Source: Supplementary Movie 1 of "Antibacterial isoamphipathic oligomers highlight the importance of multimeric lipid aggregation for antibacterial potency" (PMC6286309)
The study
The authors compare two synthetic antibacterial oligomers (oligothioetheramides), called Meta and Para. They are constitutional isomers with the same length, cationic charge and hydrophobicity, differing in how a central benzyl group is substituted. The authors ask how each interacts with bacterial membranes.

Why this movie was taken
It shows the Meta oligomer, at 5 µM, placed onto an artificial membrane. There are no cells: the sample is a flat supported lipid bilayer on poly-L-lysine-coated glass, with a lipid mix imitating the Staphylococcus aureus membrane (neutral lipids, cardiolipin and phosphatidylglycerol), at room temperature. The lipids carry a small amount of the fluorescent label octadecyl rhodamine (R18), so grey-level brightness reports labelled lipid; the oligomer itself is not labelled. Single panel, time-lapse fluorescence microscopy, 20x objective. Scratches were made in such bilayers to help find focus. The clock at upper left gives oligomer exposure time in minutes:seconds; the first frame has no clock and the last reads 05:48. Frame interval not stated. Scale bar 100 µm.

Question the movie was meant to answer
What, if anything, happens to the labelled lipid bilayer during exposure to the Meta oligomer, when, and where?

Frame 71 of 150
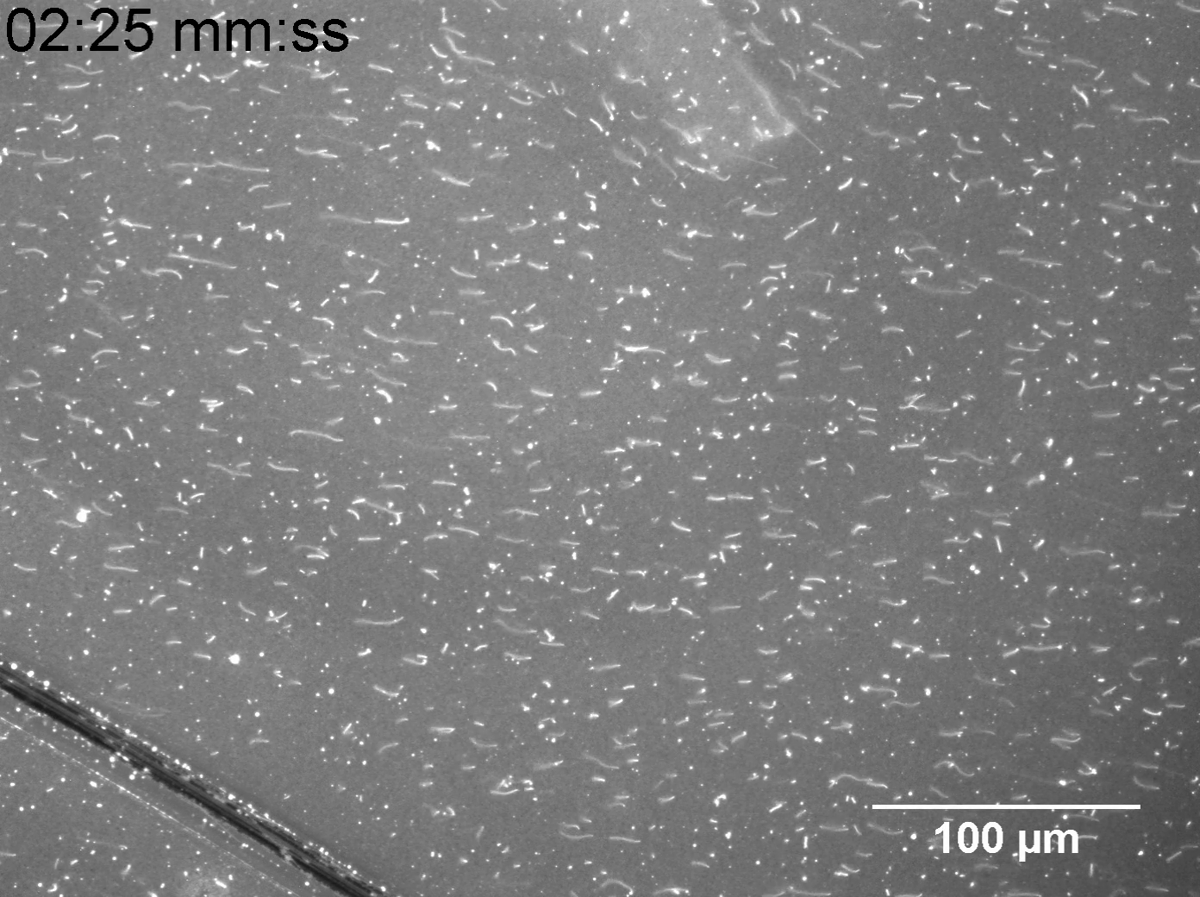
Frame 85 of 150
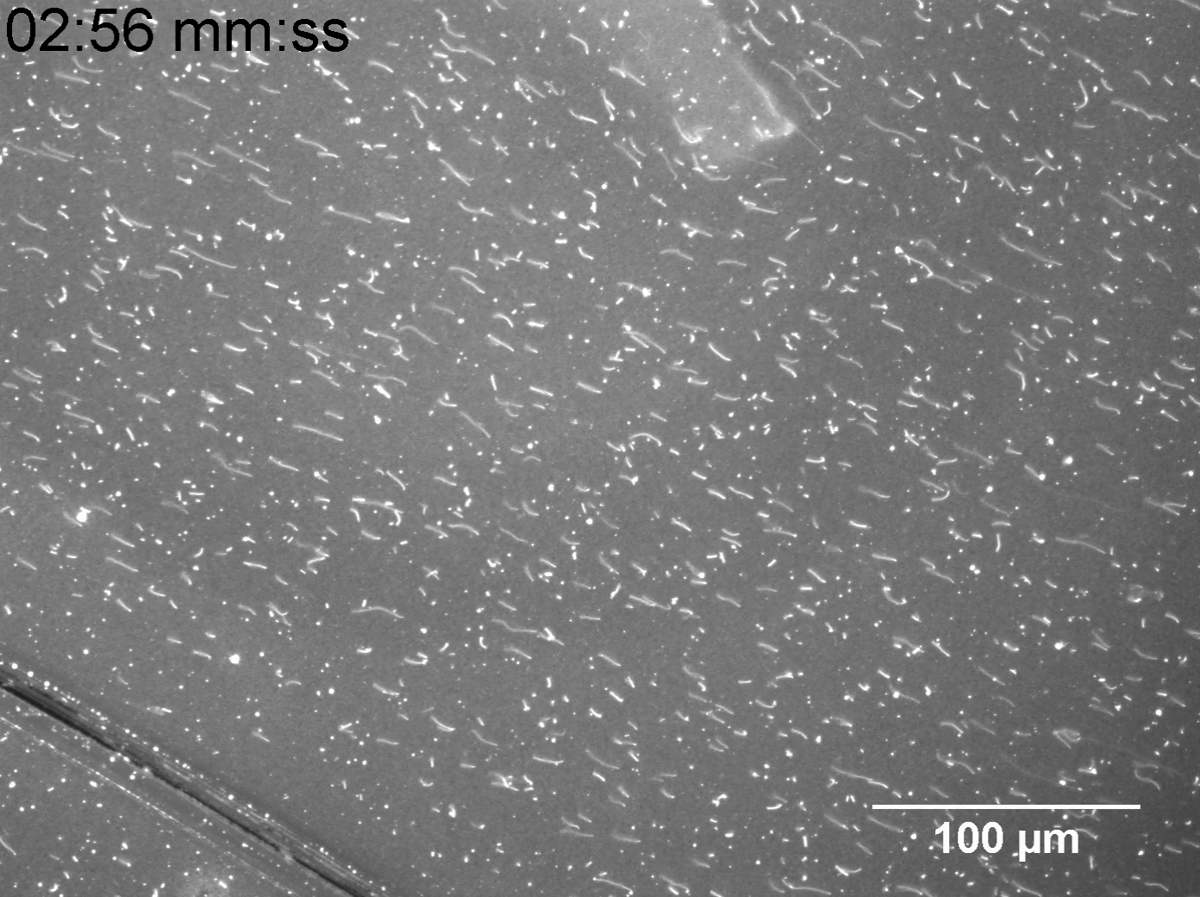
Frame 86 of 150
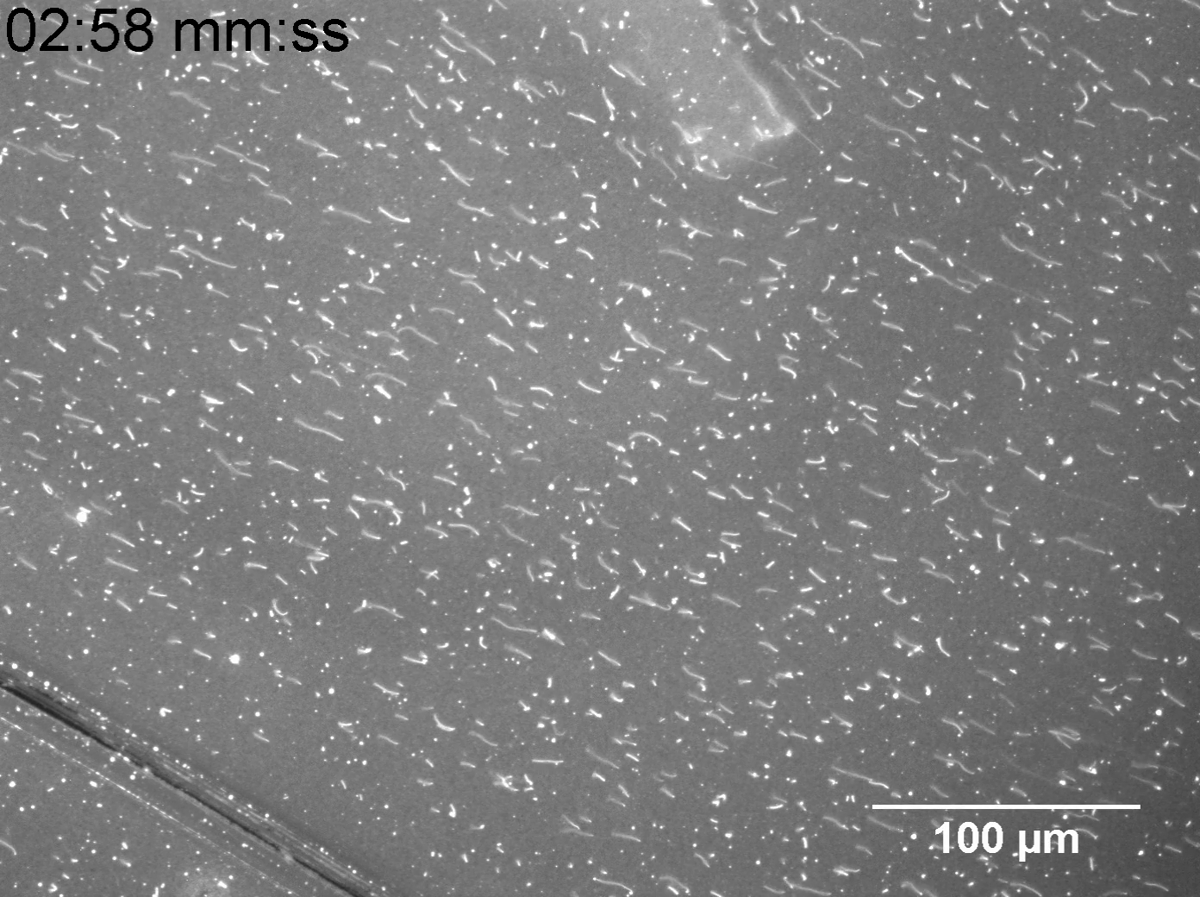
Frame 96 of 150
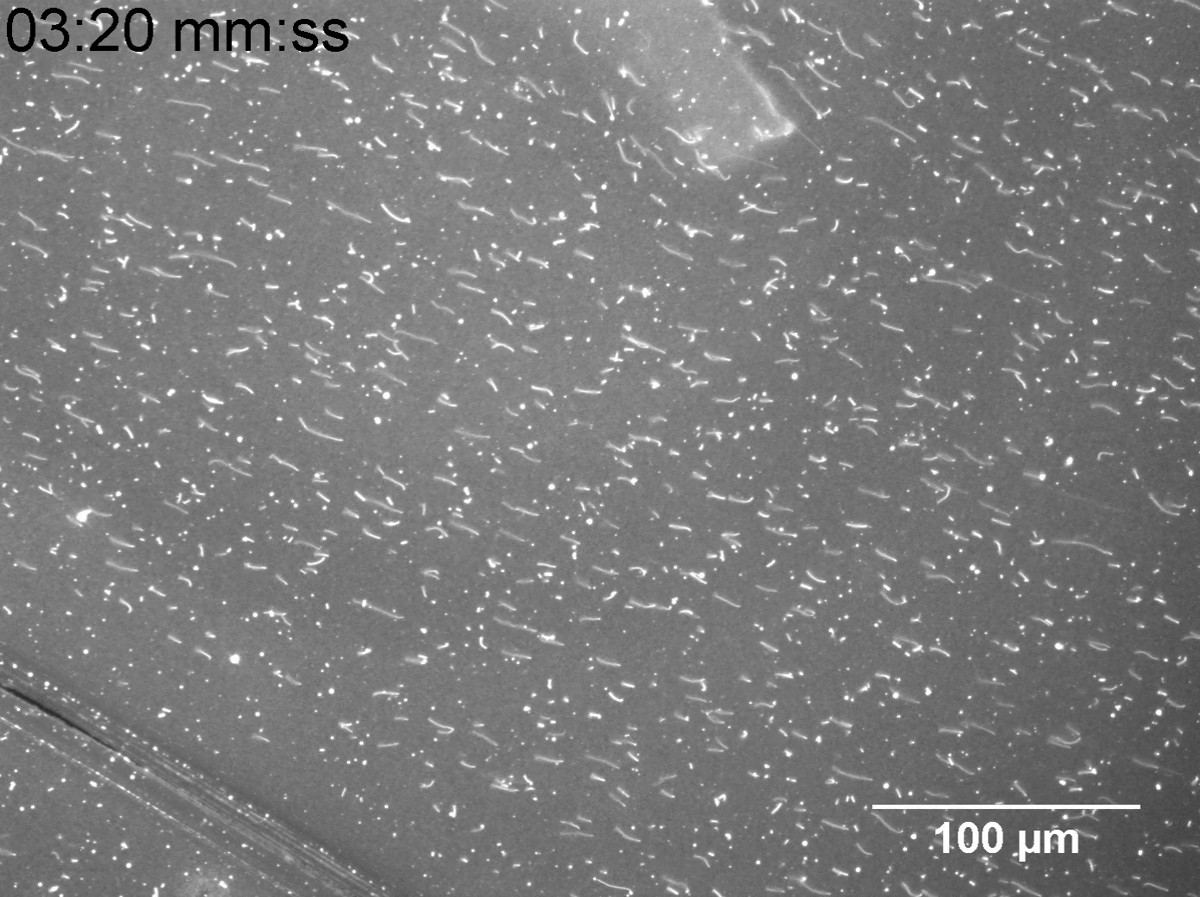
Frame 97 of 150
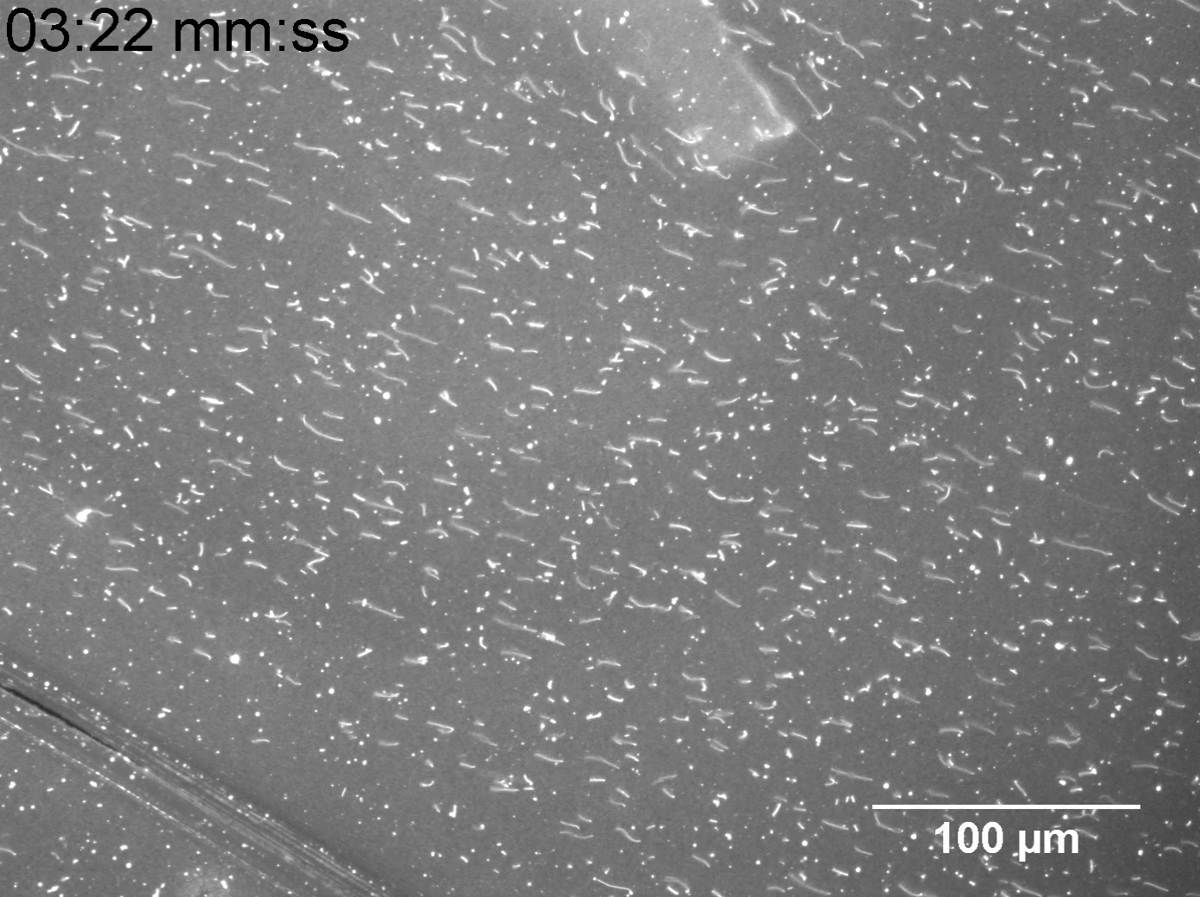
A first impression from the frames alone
The scratch stays open for about two minutes of exposure, then fills with lipid after tubulation is well advanced. Frames: the cut edges show no clear advance while puncta and tubules form from 00:04. The dark band narrows from about 02:00, mainly after 02:25, and is essentially closed by 03:46. Total tubule length levels off at about 02:45, while filling is under way, and compaction starts at about 04:00, after closure. Inference: the sheet may use two outlets in sequence, buckling into tubes first and edge spreading later, perhaps once Meta loosens pinning or raises lateral pressure past a threshold. From the scale bar, the visible scratch is only about one percent of the field, so filling it need not drive the field-wide plateau; both could reflect the same change in bound Meta. The delay is not explained by the background. A companion Para movie also fills its scratch, so this may be general to these oligomers.

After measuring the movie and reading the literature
A scratched membrane buckles first, then closes
In the one Meta movie, an artificial bacterial membrane grew bright dots and tubes for about 75 seconds before the main edges of a scratch began to creep inward and close it; in both movies of the sister compound Para the edges began moving within about 10-20 seconds, so the wait is not a general rule and its cause is untested.

What cannot be tested comes first. There is one Meta movie, with one scratch, and no buffer-only scratch, dose series or bleaching of the filled band. The one available test of the idea 'tubes first, edges later', the two Para movies, went against it.

The observation itself holds. The lower edge of the Meta scratch stays within about 0.2 µm for about 75 s, while puncta and tubes spread across the field. It then creeps inward, speeds up after two minutes, and the last dark strip disappears at about 3 min 43 s. The scratch core keeps a constant brightness until a sharp, ragged front reaches it and then rises about threefold while the surrounding sheet dims, so labelled material is arriving. Onset is earlier than the first reader's two minutes. Tubule length keeps growing for the first one to two minutes of filling, and its apparent plateau depends on threshold. The shallow shoulder of the upper edge shifts by about 0.4 µm in the first 22 s, but focus sharpened at the same time; edge stillness is therefore firm only for the lower edge and the deep part of the upper one.

The likeliest cause is that bound oligomer gives the sheet more area than its footprint, which buckles out as tubes and spreads at free edges. This is inferred. Beads line the upper edge before it advances, but the rim measure mixes beads with filling and cannot trace the source of lipid.

Filling occurs in three of three movies, the long delay in one of three. Para R18 edges creep from about 15 s and accelerate near the tubule peak; Para Texas Red edges move from about 11 s with few puncta present, and its scratch floor also brightens evenly, suggesting some redeposition. Slower Meta action (Fig. 4f) or scratch shape could set the delay. Dye trapped in grooves is a further caution: Supplementary Fig. 13 shows a scratch glowing after detergent stripped the bilayer, and the Meta band ends brighter than its surroundings.

The paper uses scratches as focus aids; Supplementary Fig. 14 shows the filled one without comment. The nearest opened study, on Pep-1, contrasts stress relief at free edges with upward bulging of continuous sheets. What remains new is seeing both in one sheet with a time offset, in a single movie. I rate this a real but modest new case of a known kind. A buffer-only scratch and a Meta dose series on matched scratches would settle it.

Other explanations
1. Slower oligomer arrival or action of Meta with the same driver and no switch (about 0.4, compatible with the best explanation). For: Meta aggregates more slowly at the middle dose in Fig. 4f, which is 7.5 µM rather than 5. Against: nothing here; not testable without doses.
2. Scratch geometry or residual coating sets the delay (about 0.3). For: Meta scratch is about 11 µm, grooved, and shallow grooves fill first; Para Texas Red is about 31 µm and flat. Against: the delay also holds along the sharp lower edge.
3. Spontaneous healing without oligomer (about 0.2). For: no buffer control; spreading onto bare glass is established. Against: edges still for about 75 s and then accelerating, in 1 of 1 Meta movies; only three pre-addition frames (about 6 s) exist, so stability before addition is barely tested.
4. Redeposition or trapping of lipid or dye in grooves (about 0.2 for Meta, higher for Para Texas Red). For: 1-2.5% lipid extraction; Texas Red floor brightens evenly ahead of the edges; Meta band overfills; Supplementary Fig. 13 shows a scratch glowing brightly after detergent removed the bilayer, without oligomer, at maximal excitation. Against: Meta core stays flat until a sharp front reaches it.
5. Imaging artefact (about 0.03). Absolute core rises about threefold while background falls. Focus sharpening affects the first 50 s only. Para R18 has a large display change between frames 5 and 8, so only ratios and edges are used there, and contrast is imperfect.

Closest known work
Nearest opened: PMC12735085 (passages), peptide Pep-1 on supported bilayers by AFM. Same: stress from peptide is relaxed at free edges, with rims and particles there, while continuous sheets bulge upward. Differs: separate samples, no gap closing, no timing in one sheet. What is left as new: one sheet showing both responses, with edge advance starting about 75 s after puncta, in one Meta movie.
PMC8537239 (opened passages): simulations of temporin tubular protrusions relieving compression; cites Domanov & Kinnunen 2006 on tubules from supported bilayers (not opened). No edge.
PMC13217610 (opened passages): tubes and tubular borders of supported bilayers; no drug, no closing gap in passages read.
PMC9733850: search listing only, compression buckling of stacked bilayers.
PMC6286309 (source, opened): same movies, closure not discussed.

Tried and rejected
Fading or normalisation as cause of filling: rejected. Drift: registered. Strict succession: rejected by overlap in Meta and by 2 of 2 Para movies. Rim beads as sole lipid source: too little signal, though the measure mixes beads and filling. Sharp tubule plateau at 02:45: threshold-dependent. My earlier statement that both edges are wholly still is narrowed: the upper shoulder creeps early, confounded by focus. Ten searches found no paper reporting delayed scratch closing under an antibacterial agent; the search covers open titles and abstracts only.

